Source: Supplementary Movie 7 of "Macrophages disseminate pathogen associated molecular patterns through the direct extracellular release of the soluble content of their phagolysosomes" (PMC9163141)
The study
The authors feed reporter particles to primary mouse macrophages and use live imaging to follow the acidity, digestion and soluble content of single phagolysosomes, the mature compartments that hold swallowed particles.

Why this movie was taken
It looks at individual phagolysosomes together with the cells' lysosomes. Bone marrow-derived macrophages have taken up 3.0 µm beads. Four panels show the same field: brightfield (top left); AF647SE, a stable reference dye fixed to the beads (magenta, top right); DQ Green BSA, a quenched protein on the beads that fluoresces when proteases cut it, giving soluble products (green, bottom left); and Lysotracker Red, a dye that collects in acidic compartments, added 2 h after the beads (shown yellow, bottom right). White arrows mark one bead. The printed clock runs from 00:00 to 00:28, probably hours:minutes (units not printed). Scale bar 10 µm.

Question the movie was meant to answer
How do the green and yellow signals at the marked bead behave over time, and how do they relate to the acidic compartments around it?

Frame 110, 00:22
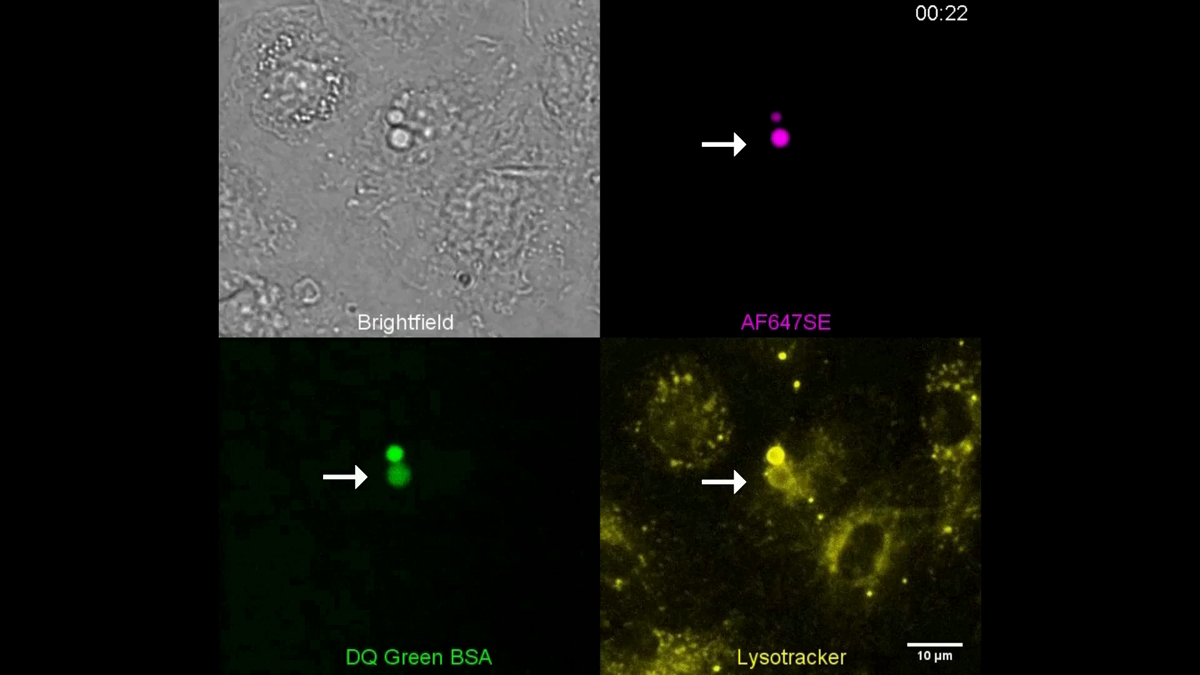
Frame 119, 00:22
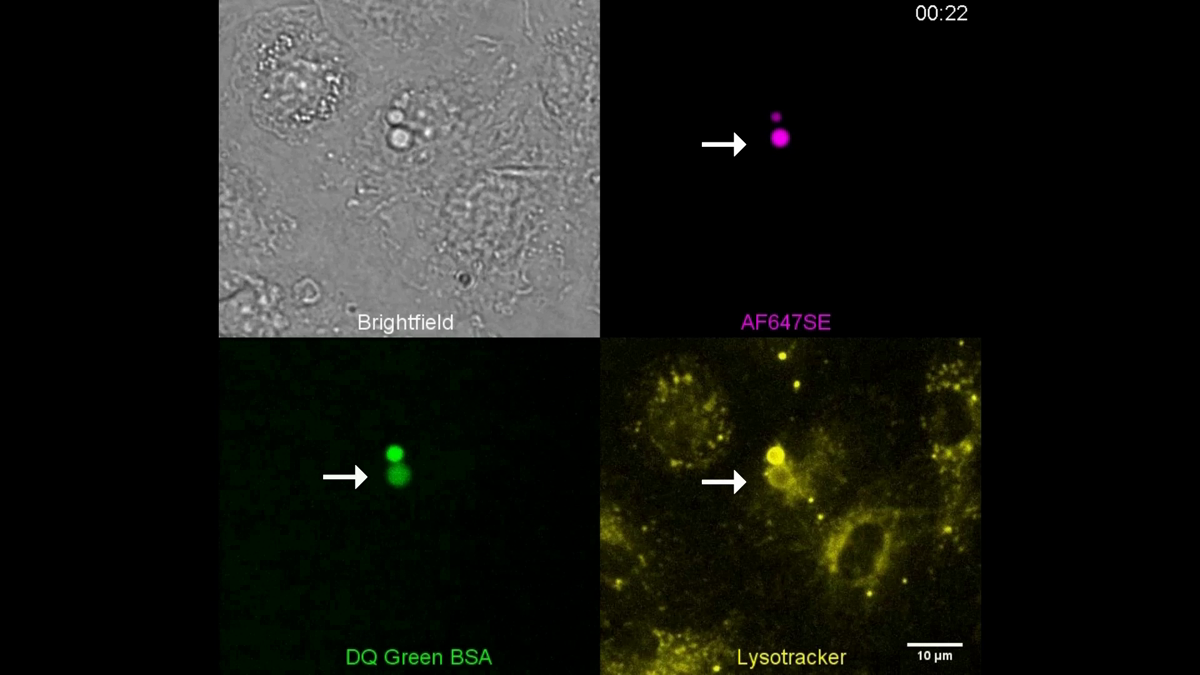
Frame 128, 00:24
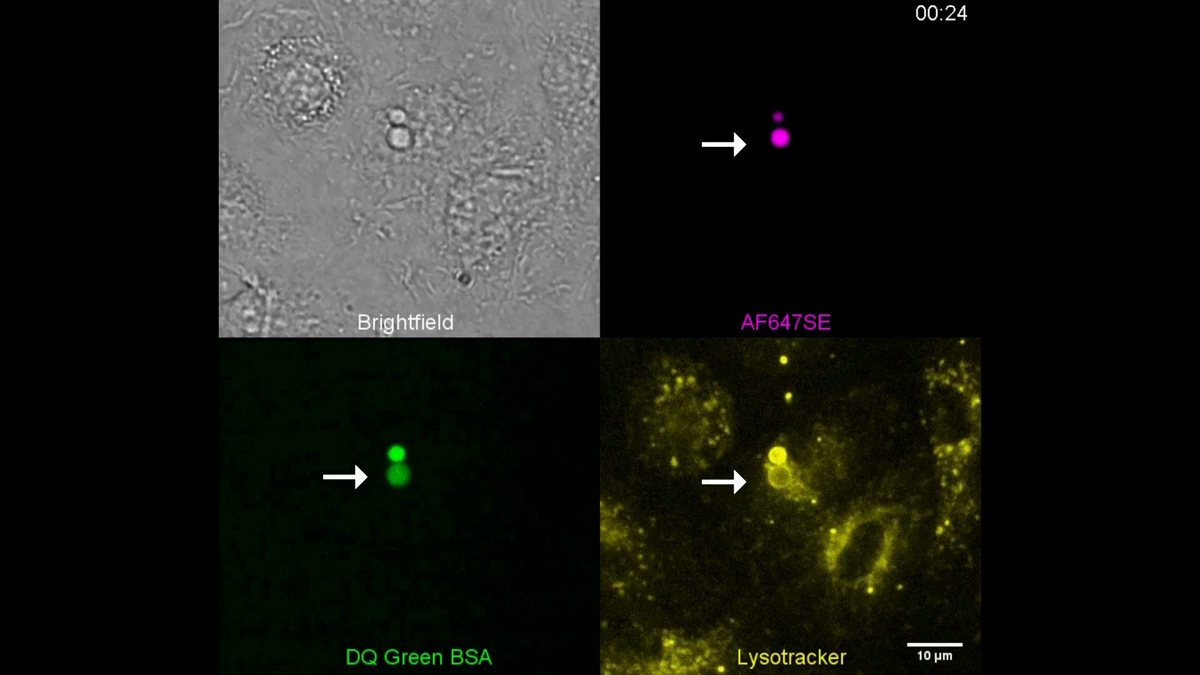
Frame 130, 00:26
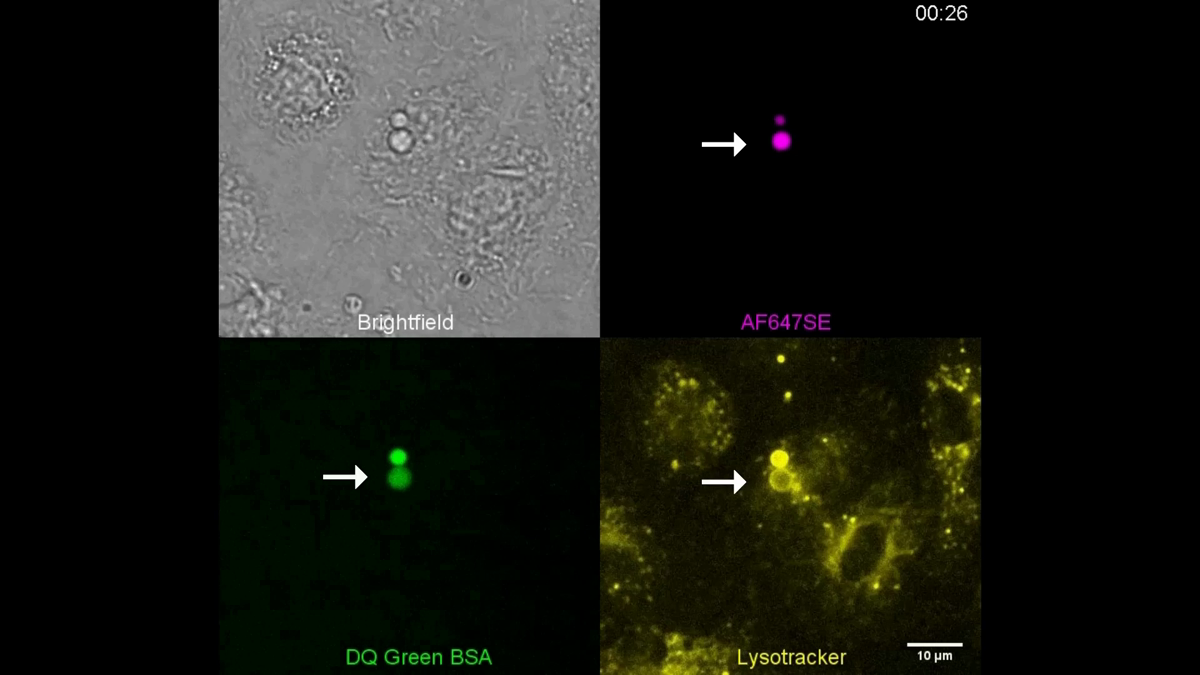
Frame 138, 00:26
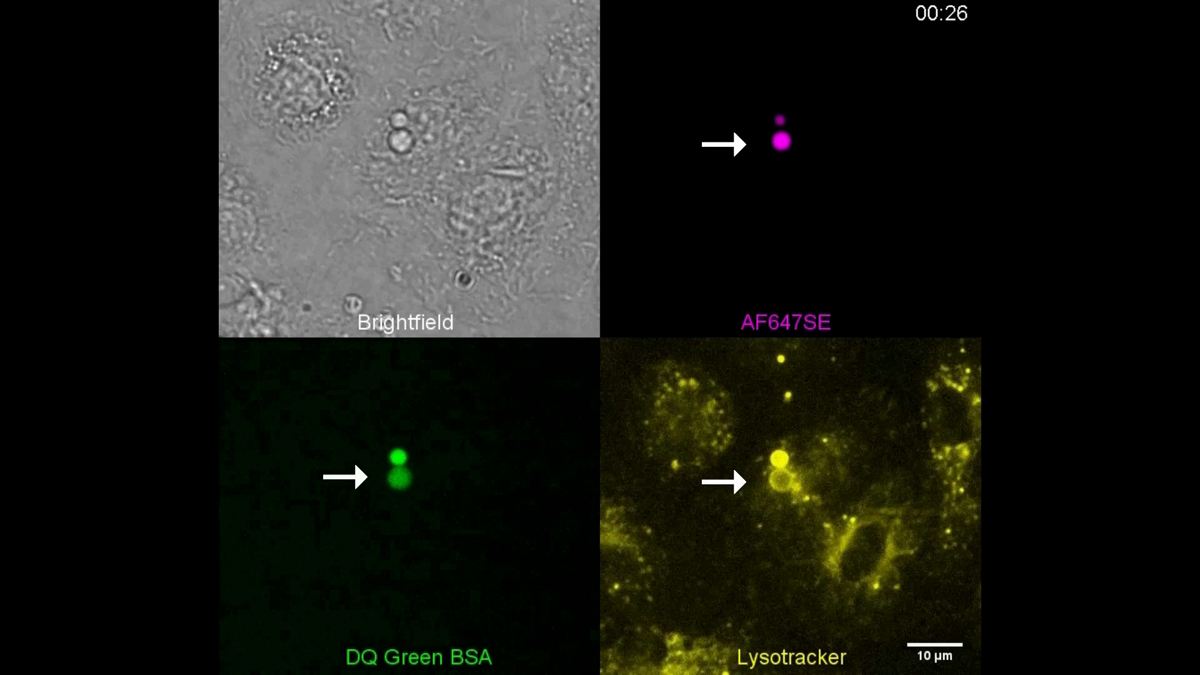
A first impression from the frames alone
Acid returns after a lag and in steps, without return of cleaved product. Seen: after the joint loss at 00:14 the Lysotracker ring rises no faster than the other macrophages until 00:22. It then outpaces them at 00:24, holds at 00:26 and outpaces them again at 00:28, while DQ Green stays near its reduced level. Known: V-ATPase can acidify a sealed phagosome within minutes, and active cathepsins would unquench any remaining DQ substrate. Inference: the lag suggests a membrane that stays leaky for some minutes or is short of pumps. The two-step rise would fit discrete lysosome fusions better than smooth pumping. The missing product suggests spent substrate, lost proteases or slow recovery. Two steps sampled every two minutes are weak evidence for true steps.

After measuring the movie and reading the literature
Acid dye rebrightens on bead; digestion signal doesn't
After one macrophage compartment suddenly lost its acid dye and digested protein, the dye brightened again over 14 minutes while the digestion signal stayed low, but a delayed, two-step recovery cannot be told from steady dye loading plus focus noise.

A macrophage compartment holding a bead can open to the outside, lose its acid and its digested soluble protein, then close again. The first reader claimed that in this movie acid returned only after a delay, in two jumps, and without digested product.

What could not be tested comes first. This is one bead and one event, imaged every two minutes, with no calibrated pH, lysosome content or protease probe. Movies 1 and 2 were opened but not measured.

The joint loss at 00:14 is clear: the Lysotracker ring falls from 206 to 114 and DQ Green leaves its display ceiling for 154, while the reference dye is unchanged. The ring then brightens to 205 by 00:28 and DQ stays low.

The reader's pattern is present in the numbers: little gain over other cells until 00:22, a small excess at 00:24, a hold at 00:26 and a jump at 00:28. Whether it means anything is another matter. The ring gains 18% in the first four minutes, ahead of all three reference cells, and loses that lead in one image at 00:20 where its edge is blurred. A two-step curve leaves smaller residuals than a line, but after the penalty for its extra levels the line is preferred in all four traces; eight points cannot exclude steps. The last jump is a single image.

A further result weakens even the return of acid. Lysotracker stays in the medium and all cells brighten. Relative to two of three reference cells, the ring does not recover until that last image. General dye loading is a serious rival.

Movie 3, with a bead-bound pH dye, is the better test. Of four tracked losses in one cell, two regain acid smoothly after about 22-28 min, with DQ rising about 6-12 min later; two do not recover, and none shows steps. A lag, and acid ahead of product, therefore occur in 2 of 4.

The source paper shows this bead with its ring restored and DQ dim (Supplementary Fig. 7b), and plots pH recovering ahead of DQ (Supplementary Fig. 2). Its text stresses quick re-acidification, resumed digestion and immediate fusion with lysosomes. Westman et al. describe transient pH flashes in Candida phagosomes and mention lysosome fusion as data not shown.

My conclusion: probably ordinary gradual recovery with slower product build-up, at about 55%. Fusion steps, a leaky membrane and the reason for low DQ remain untested. What is new is only an unproven timing in one bead.

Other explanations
1. Ring brightening before the last image is mostly general Lysotracker loading: about 30%. For: ratios to the top-left and centre cells are flat until 00:26; the dye stays in the medium. Against: final image; ratio to the lower-left cell rises; ring contrast rises.
2. Discrete lysosome fusions in two steps: about 10%. For: the reader's pattern is in the numbers, the two-step fit has smaller residuals, and acidic puncta touch the bead. Against: 2 min sampling, no content marker, AICc favours a line, 0 of 4 stepped recoveries in Movie 3.
3. Leaky or pump-poor membrane giving a true lag: about 20%, and compatible with rival 1. For: Movie 3 lags of about 22-28 min in 2 beads; ratios flat here. Against: early rise in contrast.
4. Low DQ from spent substrate, lost protease or slow recovery: not separable. Pre-loss DQ is clipped, so the loss is a lower bound; post-loss DQ is not clipped. Rivals overlap, so the figures need not add to 100%.

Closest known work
PMC9163141 (source, opened): shows this bead in Supp. Fig. 7b and pH recovery ahead of DQ in Supp. Fig. 2. It does not measure lag, steps or flat DQ in this bead.
PMC6134096 (Westman 2018, passages opened): transient pH flashes of Candida phagosomes in RAW cells at 5 s imaging; re-acidification with fusion of LAMP-positive compartments mentioned as data not shown. Same: pH loss and return, fusion proposed. Differs: hypha-driven tears, ratiometric pH, no DQ.
PMC7713255, PMC10581180 (not opened; abstracts): phagosome integrity in fungal infection.
Left as new: only the unproven lag and step timing in one bead.

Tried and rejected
Right-edge reference box fell outside the panel (zeros), discarded. Small sibling bead rejected as reference: brightens sharply and partly clips. First two frames of each time point give the same trace as all, so compression is not the cause. Brightfield focus index is normal at 00:20 (5.3), so blur there is not proven to be defocus. Two-step fit: smaller residual, worse AICc. Movie 3 track 'topR' merged with a neighbour, discarded; 'lowR' slips at index 22 and probably 14. AF647 in Movie 3 falls about 20%, so absent recovery in two beads may include bleaching. Small-bead DQ in a check was misplaced, not used.

